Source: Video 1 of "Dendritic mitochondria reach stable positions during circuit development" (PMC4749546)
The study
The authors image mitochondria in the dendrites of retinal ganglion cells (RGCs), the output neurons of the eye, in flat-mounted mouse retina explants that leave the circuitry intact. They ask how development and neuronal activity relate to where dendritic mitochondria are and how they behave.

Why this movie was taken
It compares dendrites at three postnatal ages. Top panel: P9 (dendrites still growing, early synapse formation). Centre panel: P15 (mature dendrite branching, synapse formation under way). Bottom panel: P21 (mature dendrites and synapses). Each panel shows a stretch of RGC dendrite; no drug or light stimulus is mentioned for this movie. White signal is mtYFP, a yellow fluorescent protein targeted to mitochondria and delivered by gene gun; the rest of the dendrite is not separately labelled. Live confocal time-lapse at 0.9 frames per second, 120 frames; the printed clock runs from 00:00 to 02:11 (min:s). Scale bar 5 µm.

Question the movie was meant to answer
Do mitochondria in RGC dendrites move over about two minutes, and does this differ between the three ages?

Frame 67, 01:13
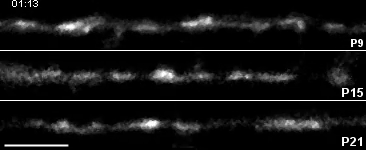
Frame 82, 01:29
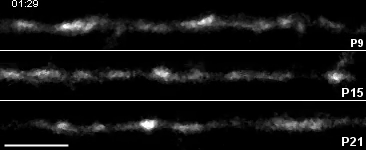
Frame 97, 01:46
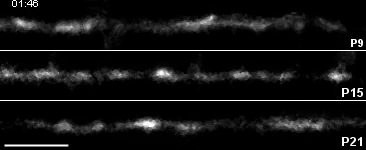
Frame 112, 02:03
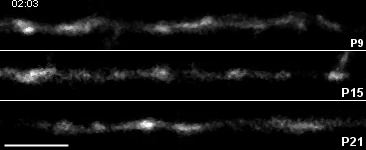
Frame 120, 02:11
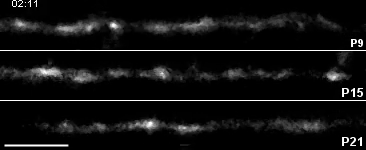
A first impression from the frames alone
A bright newcomer passes dimmed residents without visibly sharing its matrix label. Frames: P9 residents fade progressively, yet the compact mitochondrion entering at about 02:00 is clearly brighter than they are. It lies against a resident at about 02:07 and is a separate bright spot at the branch by 02:11, while that resident returns to about its earlier brightness. Inference: if residents are bleached and the newcomer was less exposed, the brightness difference acts as an accidental tracer. Full matrix mixing would have dimmed the newcomer and brightened the resident, so this supports passage over fusion more strongly than shape alone. Small or brief exchange remains possible.

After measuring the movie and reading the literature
Bright mitochondrion passes dimmer ones without fully mixing
In one event in a young retinal nerve-cell branch, a bright moving mitochondrion slips past two dimmer parked ones in about ten seconds and comes out still bright, which argues against full merging, although it was about 17% weaker in the last frame and a small exchange of contents is possible.

What cannot be tested comes first: there are no raw stacks, no record of whether the newcomer escaped bleaching, no fusion-blocked control, and the movie ends with one frame in which the newcomer is fully clear. The claim rests on one event.

That event is real. A single bright track enters the P9 dendrite at frame 110 and reaches the side branch at frame 120, at about 1 µm/s with a near-stop at frames 116-117. It runs along the lower edge of the second resident and emerges as a separate spot.

Does it keep its label? Its smoothed peak is 225 before contact and 211 and 201 after, against 129-137 for the resident. Its flux is 13.2-13.8k before, 14.7k at frame 119 and 11.4k at frame 120. To learn what that can show, I pasted the newcomer into earlier frames at the final position: unchanged it reads 13.8k±0.5k, and halved 6.9k±0.5k. Loss of half, my estimate for complete mixing with a bleached resident, is therefore excluded as far as that estimate holds. A 17% loss is not: the last frame lies just below every 10%-loss trial. Refocusing or shape change in one frame could cause that, and so could a small transfer.

The residents cannot settle it. They show no raw gain, but after fade correction the second resident leans towards a gain by about 1.2-1.3 sd, and a quarter transfer would usually be missed. So full mixing is unlikely, and brief exchange stays open.

The proposed cause of the contrast, bleached residents and an unexposed newcomer, is untested. Residents did fade, yet an earlier mover was dimmer at a time of less bleaching. Density or focus may contribute.

Separate emergence recurs: the earlier P9 mover and one of three crossings followed in Video 2. Of the other two, one leaves the picture and one stops among residents, so passage is not the only outcome. None of these gives a precise before-and-after flux.

The paper uses Video 1 for motility alone; its kymographs show crossings without measuring brightness. Elsewhere the logic is established: fly axonal residents were bleached and recovered as movers passed, and in cultured cortical neurons only about one contact in fourteen leads to fusion. A non-fusing pass is thus expected.

I judge this an ordinary observation in a new setting: one dendritic pass in intact retina, full mixing unlikely, small exchange undecided.

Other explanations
1. Brief contact with partial matrix exchange (about 0.18): the near-stop at 116-117, the 17% final drop and the weak lean towards R2 gain fit. Against: no drop at frame 119, though that value may include R2's end. Not excluded up to about a quarter of the label.
2. Full fusion then fission of a similar piece (about 0.05): predicts a much dimmer emerging piece; the mover test has power against this.
3. Newcomer bright because better focused: would not explain separateness. FWHM across the dendrite is 5-7 px before and after; whether residents sit slightly out of focus is unresolved.
4. Newcomer brighter for reasons other than escaping bleaching: open. An earlier mover, seen when residents were less bleached, was dimmer after crossing (smoothed peak 134-151; no saturation), so exposure alone is not shown to set mover brightness. One earlier mover is thin evidence.
5. Splice, repeated frame or drift: about 0.01; residents stay put and the object advances through 11 consecutive frames.

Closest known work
Nearest: PMC4705540 (passages read). Fly larval motor axons; stationary mitochondria bleached by about 80% and watched as moving ones passed. Abrupt recovery coincided with passing movers and was read as fusion (66±32% of stationary mitochondria recovered within 55 min); its model also has movers that simply pass by. Same logic, deliberate and better powered. Differs: axon, fly, 55 min.
PMC4798454 (abstract opened): in cultured cortical neurons only one in every 14th contact results in fusion, so a non-fusing pass is the expected outcome. Differs: culture.
PMC3981180 (passages read): contiguous mitochondria can couple electrically without matrix protein exchange; it describes Liu et al 2009 kiss-and-run as exchanging soluble matrix proteins. Liu et al itself not read; a guessed id was unavailable.
PMC10175236 (searched inside): nothing on non-fusing passes in the passages seen.
Left as new: only the setting, one pass in an intact-retina RGC dendrite.

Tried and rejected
Resident-gain test as proof of no exchange: too weak, by injection. Whole-R2 test: one usable frame and large null scatter. P15 newcomer as a positive control for fusion: total signal at x 0-110 stays roughly constant while the mass spreads and partly moves on, so not called fusion; no true fusion event was available as a control, so only injected controls were used. Bleaching as sole source of the contrast: not supported. Earlier P9 mover as a flux replicate: only 4.9k in a narrow gap window at frame 15 against 6.4k-11.2k after in another window, later mixed with R2's extension; not comparable, though it shows no loss. Two further Video 2 crossings: no usable after-value. Earlier draft's statement of near-conserved flux was narrowed after a check.

